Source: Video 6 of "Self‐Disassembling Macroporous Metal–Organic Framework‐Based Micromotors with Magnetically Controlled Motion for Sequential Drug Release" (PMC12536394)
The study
The authors make micromotors about 2.8 µm across from a porous zinc-imidazole framework (ZIF-8) with an iron oxide (Fe3O4) core. They test magnetic steering, loading and release of two anticancer drugs (5-fluorouracil and doxorubicin), and effects on cultured Caco-2 human colon adenocarcinoma cells.

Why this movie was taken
It is part of the tests of magnetic motion in a biological medium. A 1 µL drop of micromotor suspension was added to a well of Caco-2 cells and filmed on an inverted optical microscope while the magnets were operated. Electromagnets (5.5 V, switched on demand) supply a magnetic gradient; two permanent magnets turned by a motor (1 V, clockwise) supply a rotating field. Single greyscale panel, no fluorescent marker. The yellow circle and the words "Start driving motion" were added by the authors. Scale bar 10 µm. Frame interval and playback speed are not given; whether these micromotors carry drug is not stated.

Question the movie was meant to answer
How does a micromotor behave under magnetic actuation in culture medium with Caco-2 cells, and does it affect a cell?

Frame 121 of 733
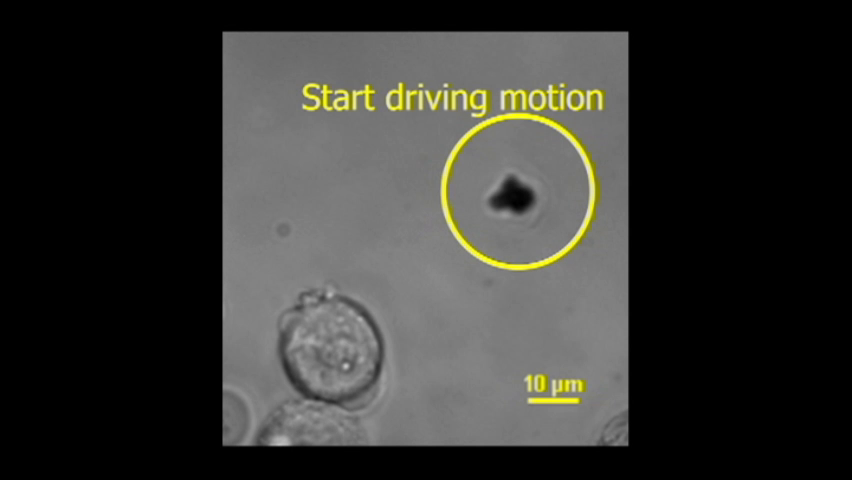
Caco-2 cells come from a human colon tumour and normally spread on the dish, joining into flat epithelial islands. Here the main cell is instead round, about 20 µm across, and touches a granular neighbour. It is probably loosely attached, freshly settled or already stressed; mitotic rounding is possible, but no condensed chromosomes can be made out. Clear, smooth bulges on its flanks and a cluster of small vesicle-like protrusions on top look like blebs, where membrane lifts away from the actin cortex under internal pressure. Its edge is otherwise continuous and its cytoplasm granular, so it has not obviously burst, though this contrast cannot prove viability. These features precede any contact, so they cannot be credited to contact with this motor.

The circled object is opaque, as expected for iron oxide, but it is lobed and roughly 9 µm wide, so it is probably a clump of several 2.8 µm micromotors. It lies about 30 µm of open medium away from the cell. A field gradient should pull its Fe3O4 cores, while a rotating field should turn the whole clump; at this scale viscous drag stops it almost as soon as the force does. The label marks the start of driving, and the test is whether the clump can be steered to a cell and disturb it.

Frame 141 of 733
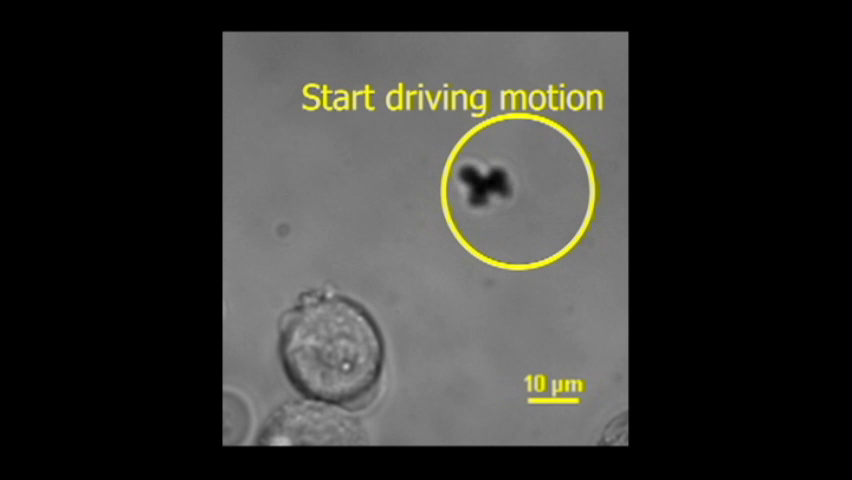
The micromotor clump is now tumbling and travelling under the magnets, still well clear of any cell. Its silhouette switches between compact, elongated and three- or four-lobed, up to about 11 µm across. This supports an aggregate of several motors turning partly out of the focal plane, as torque on its Fe3O4 cores would produce, though the lobes might also rearrange.

Travel is uneven: the clump first drifts up to nearly 4 µm away from the main cell's side, then jumps about 6 µm back and continues more slowly, for a net shift of about 6 µm. Such a step is too large and abrupt for Brownian motion of a body this size. Changing magnetic pull is likely, perhaps helped by rolling against the dish. The specks nearby stay put, but they are probably stuck down or in the optics, so they only weakly exclude bulk flow. The path runs mostly sideways, leaving nearly 30 µm of medium.

The main cell's outline, blebs and granules look unchanged, so driving the clump at this distance has no visible effect on it.

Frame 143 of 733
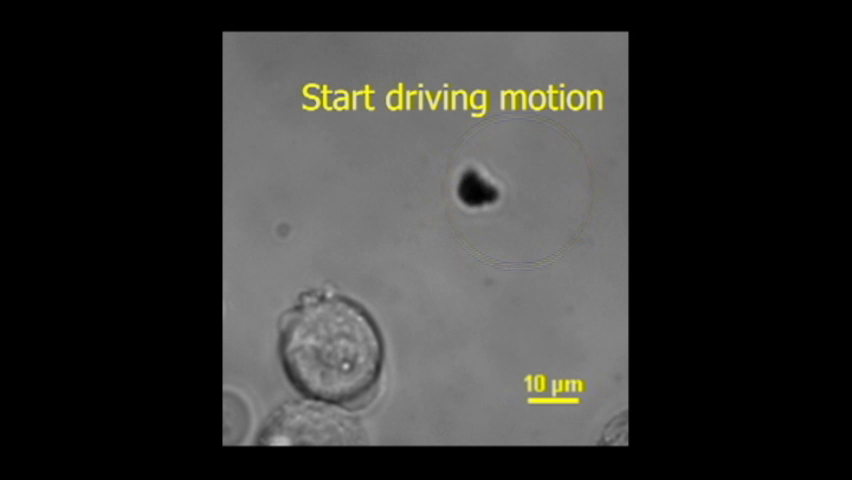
The micromotor clump has turned to present a different face, with little net travel. Its open, four-lobed outline, about 10 µm across, has become a compact wedge of about 8 µm within two frames, while the edge on the main cell's side stays almost in place. Its apparent centre moves only 1–2 µm, much of which could come from the change in outline.

No fragment appears nearby, so shedding of motors is unlikely. Probably magnetic torque on the Fe3O4 cores has tipped the clump so that some lobes now overlap along the viewing axis. The lobes folding together under magnetic attraction would look similar; if the open, four-lobed shape returns, that would favour tumbling. With so large a change in two frames, the sense of rotation cannot be read.

The main Caco-2 cell, still nearly 30 µm away, keeps the same outline, blebs and granules. Any flow stirred up by the turning clump is therefore too weak at this range to deform it visibly.

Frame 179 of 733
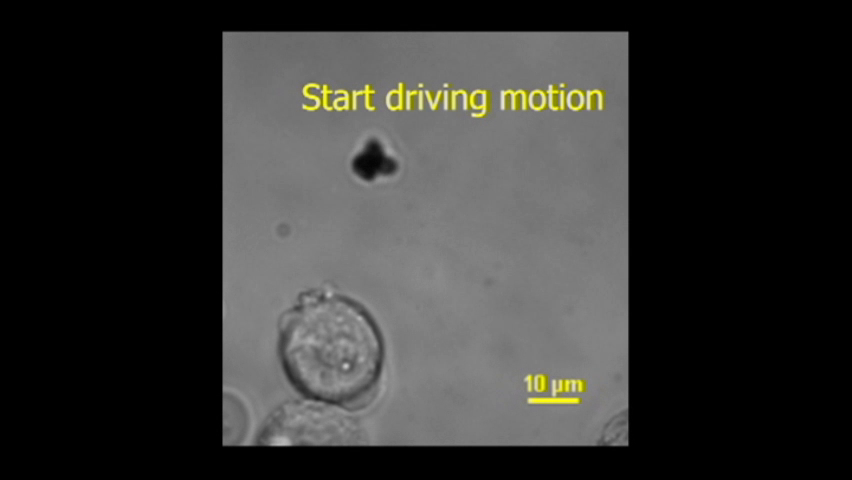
The micromotor clump is now being driven on a sustained run, about 20 µm in one direction. It starts slowly, speeds up, then eases slightly without reversing as it did earlier. A field gradient pulling on the Fe3O4 cores is probably responsible, with rolling against the dish possibly adding to it; the path alone cannot separate the two. Bulk flow is only weakly excluded, because the specks that stay put are probably stuck down or in the optics.

The clump keeps tumbling as it travels. Its open, multi-lobed face returns twice between compact views, which favours one fairly rigid aggregate turning over, rather than lobes folding together. No motor visibly breaks away.

The route runs mostly across the field, not straight at the main Caco-2 cell, but it brings the clump roughly opposite the cell's blebbed end and narrows the gap to about 22 µm. The cell's outline, blebs and granules still look unchanged, so there is no contact and no visible response yet.

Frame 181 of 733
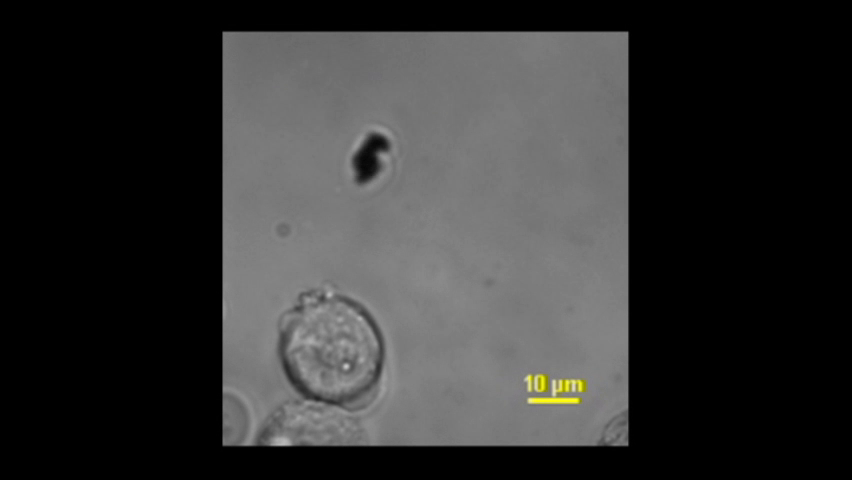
The magnets are still turning the micromotor clump, but its run barely advances here. Within one or two frames its broad, three-lobed face gives way to a narrow, hooked one, about 11 µm long and 6 µm wide, with a notch where the side lobe stood out. Its trailing or leading progress cannot be judged, because the apparent centre shifts only about 1 µm, no more than the outline change itself could produce.

The side lobe has probably swung into line with the rest as torque on the Fe3O4 cores tips the aggregate. No detached motor appears nearby, so loss of that lobe is unlikely. The hook could also mean some flexing between motors, which one silhouette cannot exclude. The caption's disappearance is an edit and does not show that the field changed.

The main Caco-2 cell remains about 20 µm away, with its blebs, rim and granules unchanged. Neither contact nor any visible mechanical effect of the turning has occurred.

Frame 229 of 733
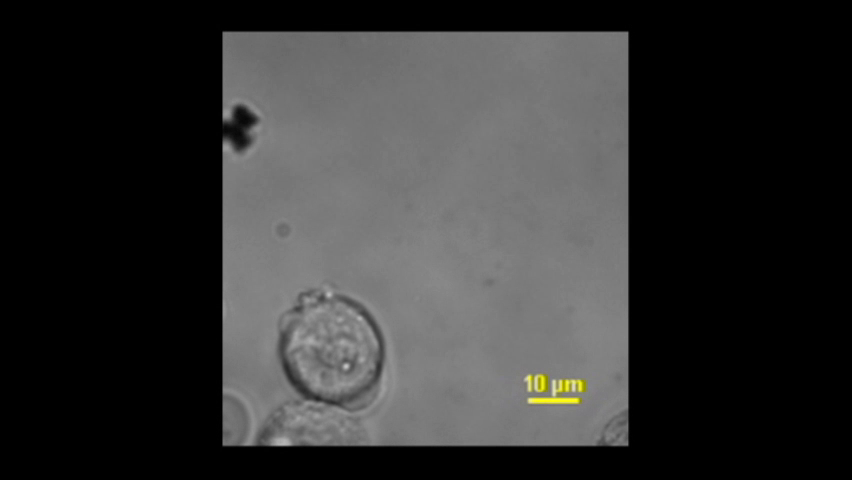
The magnets carry the micromotor clump on past the main Caco-2 cell, and it starts to leave the field without touching it. The clump travels about 25 µm in the same sideways direction as the last run, mostly at a steady pace, with one interval covering about 8 µm, at least twice its neighbours. A steady magnetic pull, perhaps with rolling, fits the run; flow is not strictly excluded, because the specks that stay put are probably stuck down or in the optics. The jump could be a stronger pull, the clump pivoting over a long lobe on the dish, or uneven frame timing.

The motors still turn as one body: the hooked outline becomes two-lobed, compact, then open and lobed again, with no detached motor visible. This further favours tumbling over collapse of the lobes.

The clump also drifts several micrometres away from the cell, widening the gap from about 20 to 30 µm. The cell's rim, blebs and granules show no evident change, so a pass at this range causes no visible disturbance. Contact has still not been tested.

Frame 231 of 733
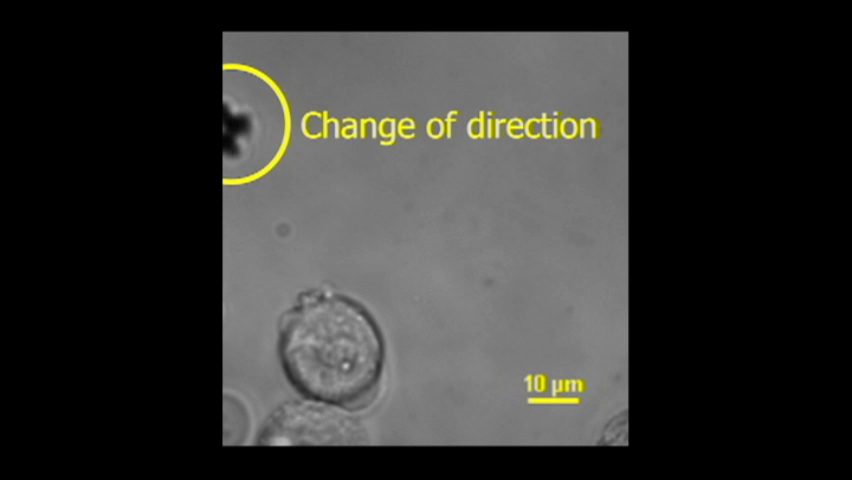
The micromotor clump is still edging out of view as the authors mark a "Change of direction", so the label announces a steering command whose effect is not yet visible. The clump's visible side shifts about 1.5 µm further along the old course, though its turning could account for much of that. Viscous drag leaves essentially no coasting at this scale, so the clump should follow a new magnetic pull almost at once. The field has probably not yet been switched, or has only just been.

The Fe3O4 cores still feel a torque: the two lobes that faced the open medium now point sideways and toward the main cell's side of the field, and another lobe shows at the field edge. A partial turn of one rigid aggregate fits this, but with part of the clump out of view, neither its sense of rotation nor its intactness can be confirmed.

The main Caco-2 cell, about 30 µm away, keeps its blebs, rim and granules unchanged.

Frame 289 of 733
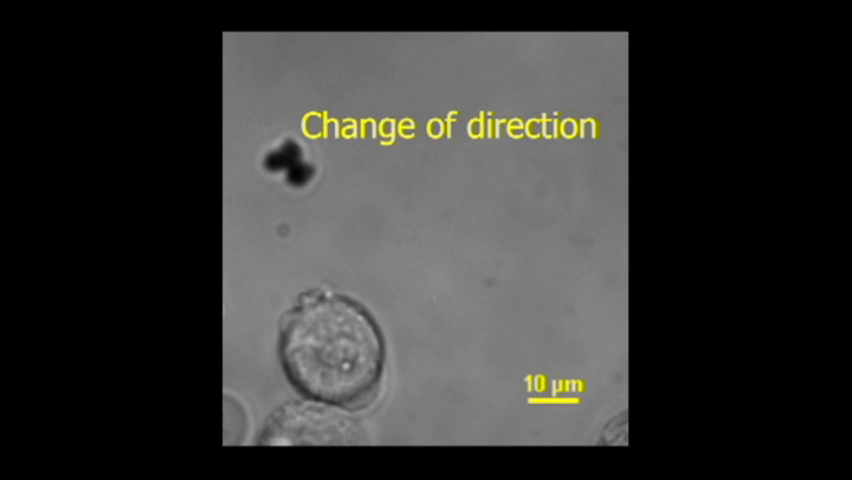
The micromotor clump has reversed course and is now curving toward the main Caco-2 cell, so it does answer the steering command. It first comes straight back into view, then its path bends cellward, for about 12 µm of return and 6–7 µm of approach. The gap to the blebbed end falls from about 30 to 20 µm.

Electromagnets probably redirected the pull on its Fe3O4 cores. In the same authors' Video 4, motors turn onto new courses when the electromagnet direction is changed, while the rotating magnets alone give a slower, curved drift. If the permanent magnets kept turning clockwise, as described, rolling alone would not readily explain the reversal, which favours the gradient as the main steering force, with rolling possibly adding speed.

The whole clump is visible again, alternating between elongated, compact and three-lobed views as it travels, consistent with an intact, tumbling aggregate.

The cell's rim and granules look the same, but a smooth bleb beside its vesicle cluster has sunk by roughly 0.3 µm since driving began. With the motors always about 20 µm or more away, this slow settling probably belongs to the cell itself. There has been no contact yet.

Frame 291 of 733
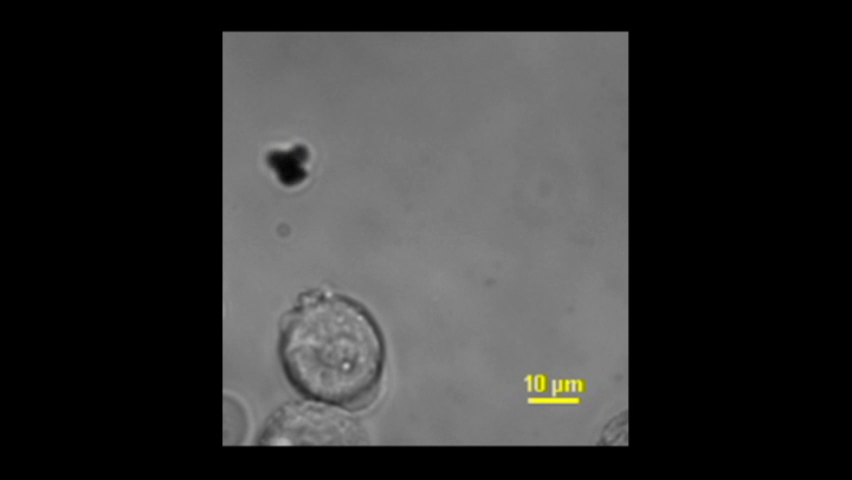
The magnets turn the micromotor clump almost on the spot here, so its approach to the main Caco-2 cell makes no measurable progress. Its bent, elongated three-lobed outline, about 10 µm across, becomes a more compact three-lobed one of about 8.5 µm. Its apparent centre shifts well under 1 µm, less than the change in outline could produce, and the gap to the blebbed end stays near 20 µm.

Torque on the Fe3O4 cores has probably tipped the aggregate to show another face. All three lobes remain joined and no fragment appears nearby, so loss of a motor is unlikely, though slight flexing between motors remains possible. Two frames are too few to tell whether the pull toward the cell has paused. The direction caption ending is only an edit.

The cell's blebs, rim and granules are unchanged, so turning at this distance still causes no visible deformation, and contact remains untested.

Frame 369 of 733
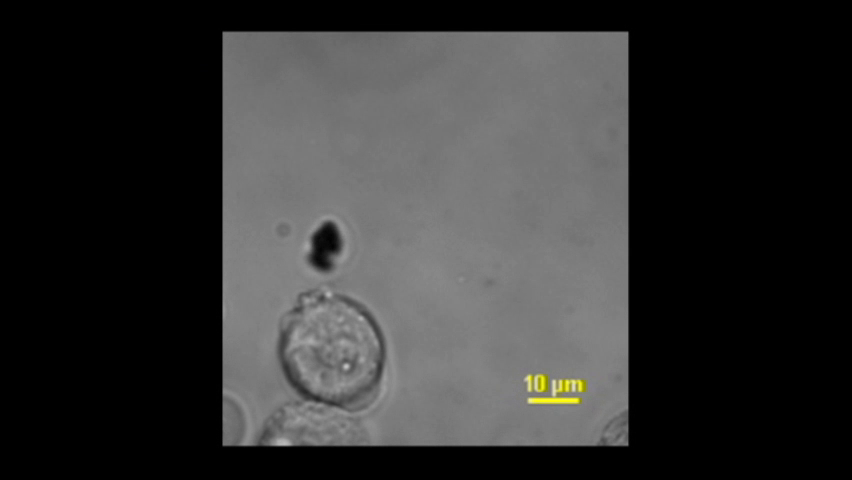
The magnets have now steered the micromotor clump almost onto the main Caco-2 cell, bringing it about 16 µm closer while it shifts about 7 µm sideways into line with the blebs. The projected gap falls from about 20 to 3 µm. Progress is uneven, with no sustained reversal, so redirected magnetic pull on the Fe3O4 cores probably still drives it, with rolling possibly helping.

The clump keeps tumbling, and its three-lobed face returns in nearly the same orientation about every 16 frames, with compact views between. That regular return is good evidence for one rigid aggregate locked to a rotating field, making substantial flexing between motors less likely. A faint speck stays still as the clump passes right beside it, so it is probably stuck down or outside the clump's plane and says little about flow.

The cell's rim and granules keep their places. Its smooth bleb goes on flattening by about 0.1 µm while the opposite lower flank bulges out by about 0.2 µm, steps as slow as before the clump came near. Stirring at this range therefore causes no evident deformation, although a height difference could make the true gap larger. Contact has not yet occurred.

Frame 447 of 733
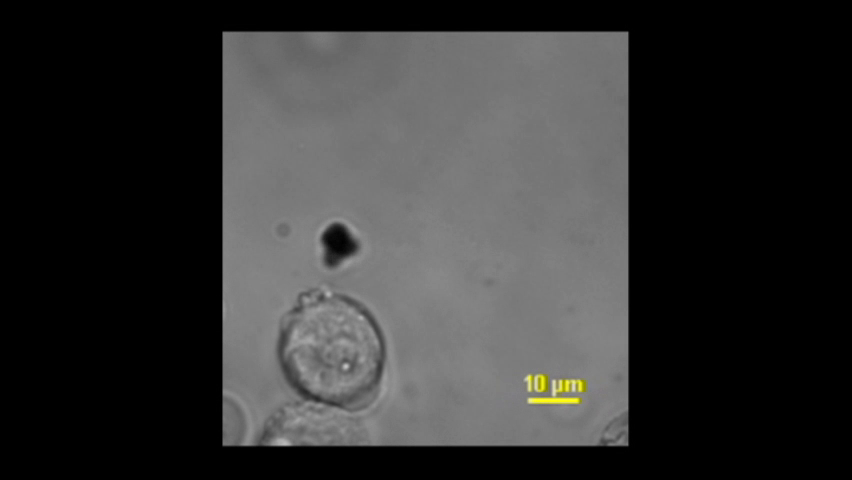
The micromotor clump stalls just short of the main Caco-2 cell and now spins flat, like a propeller. It shifts about 2–3 µm sideways early on, then stays almost in place while the projected gap remains about 3–5 µm. Unlike the earlier tumbling, it keeps showing one three-lobed face, which only rotates within the image plane and returns to the same orientation about every 14 frames. Its length and width hardly vary, so the aggregate is rigid and its axis of rotation has tipped to near-vertical. The hand of the spin cannot be read, because it turns too far between frames.

Torque on the Fe3O4 cores therefore continues without net travel. The on-demand gradient may be off or weak. However, a clump spinning about a vertical axis cannot roll along the dish either, so this stall does not tell pull and rolling apart. The clump may have settled onto a flat face, or the field may have changed; an unseen obstacle or tether could also hold it back.

The cell's rim and inner granules keep their places. Its flank bleb continues to flatten and the opposite lower flank to bulge, each by only 0.1–0.2 µm, in line with the slow trend before the clump arrived. Prolonged spinning this close thus causes no evident deformation of its own. Contact is still untested.

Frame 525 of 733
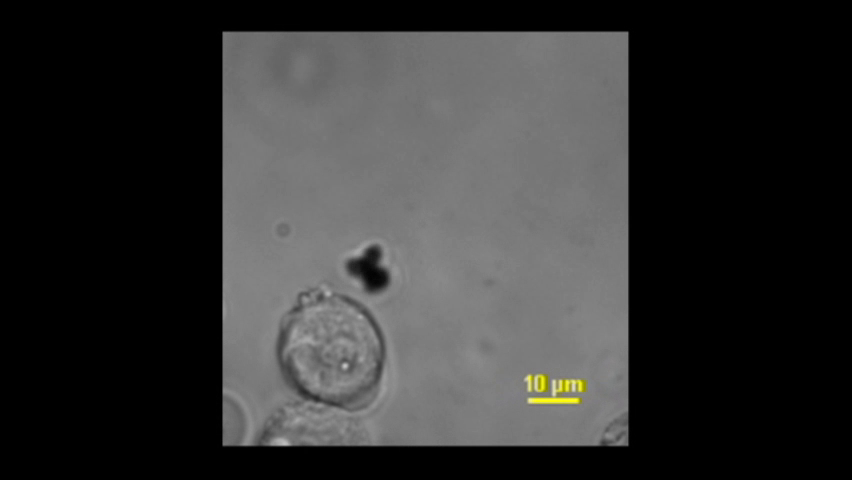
The micromotor clump breaks its stall and makes its closest approach yet to the main Caco-2 cell, then moves along the cell's shoulder. It first keeps spinning flat in place, then travels about 4 µm cellward while tipping onto new faces, until a lobe meets the bleb cluster in projection with no measurable gap. It next shifts about 6–7 µm sideways, reopening a gap of 2–3 µm. A brief touch is likely, but this view cannot exclude a height difference.

Turning also becomes hesitant here: the same face persists for several frames just before the approach, at the closest point, and again as it moves off, whereas the free clump usually showed a new pose every two frames. Drag or friction against the blebs could slow it, but it also pauses when still slightly clear of them, so a change in the field is equally possible. Renewed magnetic pull on the Fe3O4 cores probably drives the approach; the sideways step could be new steering or deflection by the cell. Two faint out-of-focus bodies drift in different directions, so uniform flow is an unlikely cause. Renewed travel argues against a lasting tether.

The bleb cluster and the near rim are in place afterwards, so any touch left no visible deformation. The far lower flank bulges out by about another 0.5 µm, as part of a drift that began much earlier. Slower or molecular effects would not show here.

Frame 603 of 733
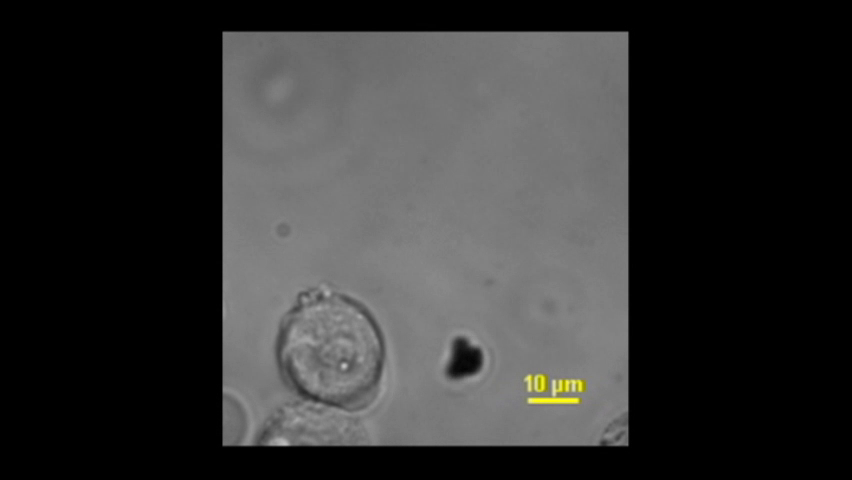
The magnets now pull the micromotor clump away from the main Caco-2 cell, so the approach proves reversible. It first hovers by the cell's shoulder, stepping out and back by a few micrometres while turning, and early in its departure one lobe crosses the cell's edge in projection for a moment before clearing it within two frames. It then runs roughly 25 µm in all diagonally past the flank, unevenly, and the gap widens from about 3 to 10–12 µm. Continued travel well clear of the cell favours new magnetic steering over deflection by the cell surface. Two out-of-focus bodies drift on different courses, so uniform flow does not explain it.

The clump leaves without visibly dragging membrane or blebs, so any touch created no firm adhesion. Its lobed, elongated and compact faces alternate with no fragment seen, as expected if torque on the Fe3O4 cores again tumbles one aggregate.

The near rim, bleb cluster and granules show no damage. On the far lower flank, away from the motors, a pale crescent now separates the outer edge from the cell body, the slow outward bulging having gained another 0.2–0.3 µm. It lies on the wrong side for a contact wound and began earlier, so slow bleb growth or slight cell rotation is more likely. Drug or zinc release, or slower toxicity, cannot be read here.

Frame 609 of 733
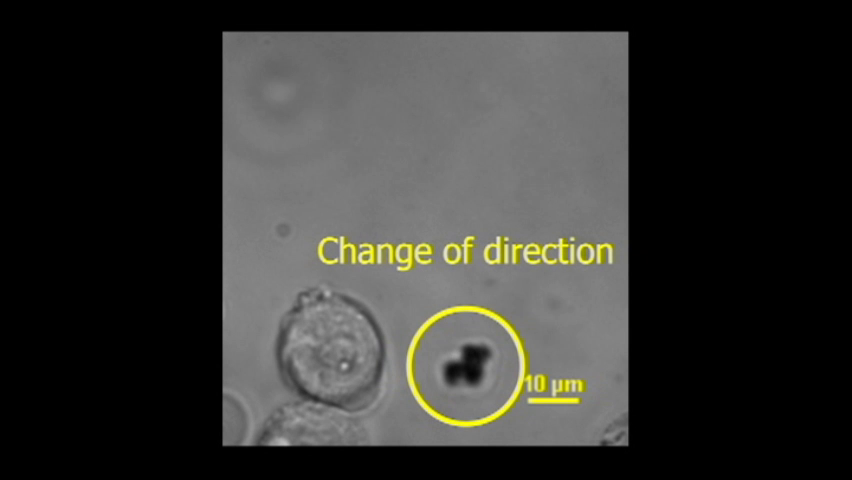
The magnets have stopped carrying the micromotor clump away from the main Caco-2 cell but keep turning it, as the authors mark another "Change of direction". It first slips about 1.5 µm further along the cell's flank, partly perhaps through its changing outline, then turns almost in place with the gap still 10–12 µm. Since drag allows essentially no coasting, the gradient pulling on its Fe3O4 cores has probably been switched off or is being redirected, while torque from the rotating field continues. No new heading is visible yet.

The clump goes from a notched wedge through narrow and compact views to an open face of about four lobes. Each lobe is roughly 3–3.5 µm wide, close to one 2.8 µm motor, which strengthens the reading of an aggregate of at least four motors. Tumbling explains the change, and no fragment separates.

The cell's blebs, rim and granules do not change over these few frames. The flank that the motors came near is intact, and only the slow bulging of the opposite flank, which began before any close approach, distinguishes the cell from its earlier state.

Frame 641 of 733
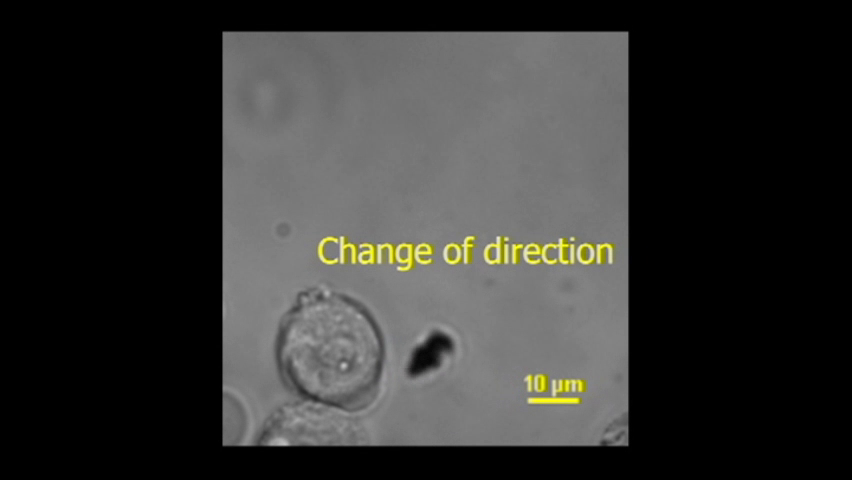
The magnets now bring the micromotor clump back toward the main Caco-2 cell, so it responds to a second steering command, with some delay after the label. It first slips about 3 µm further along the old course and then shifts about 4 µm cellward. It turns there with little net travel before running about 6 µm diagonally back toward the cell's flank. The gap falls from about 12 to 5 µm from the rim itself, and less from the translucent bulge below it. Redirected magnetic pull on the Fe3O4 cores probably drives this. Two out-of-focus bodies keep to their own separate courses meanwhile, without following the clump's turns, so uniform flow is an unlikely cause, though local currents remain possible.

The same lobed face appears twice while the clump hovers, and it ends in a long, hooked view much like one seen earlier. That recurrence favours one rigid aggregate tumbling under torque and weakens the earlier suggestion that the hook came from flexing. No motor separates.

The cell's near rim, bleb cluster and granules look the same, while the opposite flank creeps outward by a further 0.1–0.2 µm. This second approach has not reached contact or caused visible deformation.

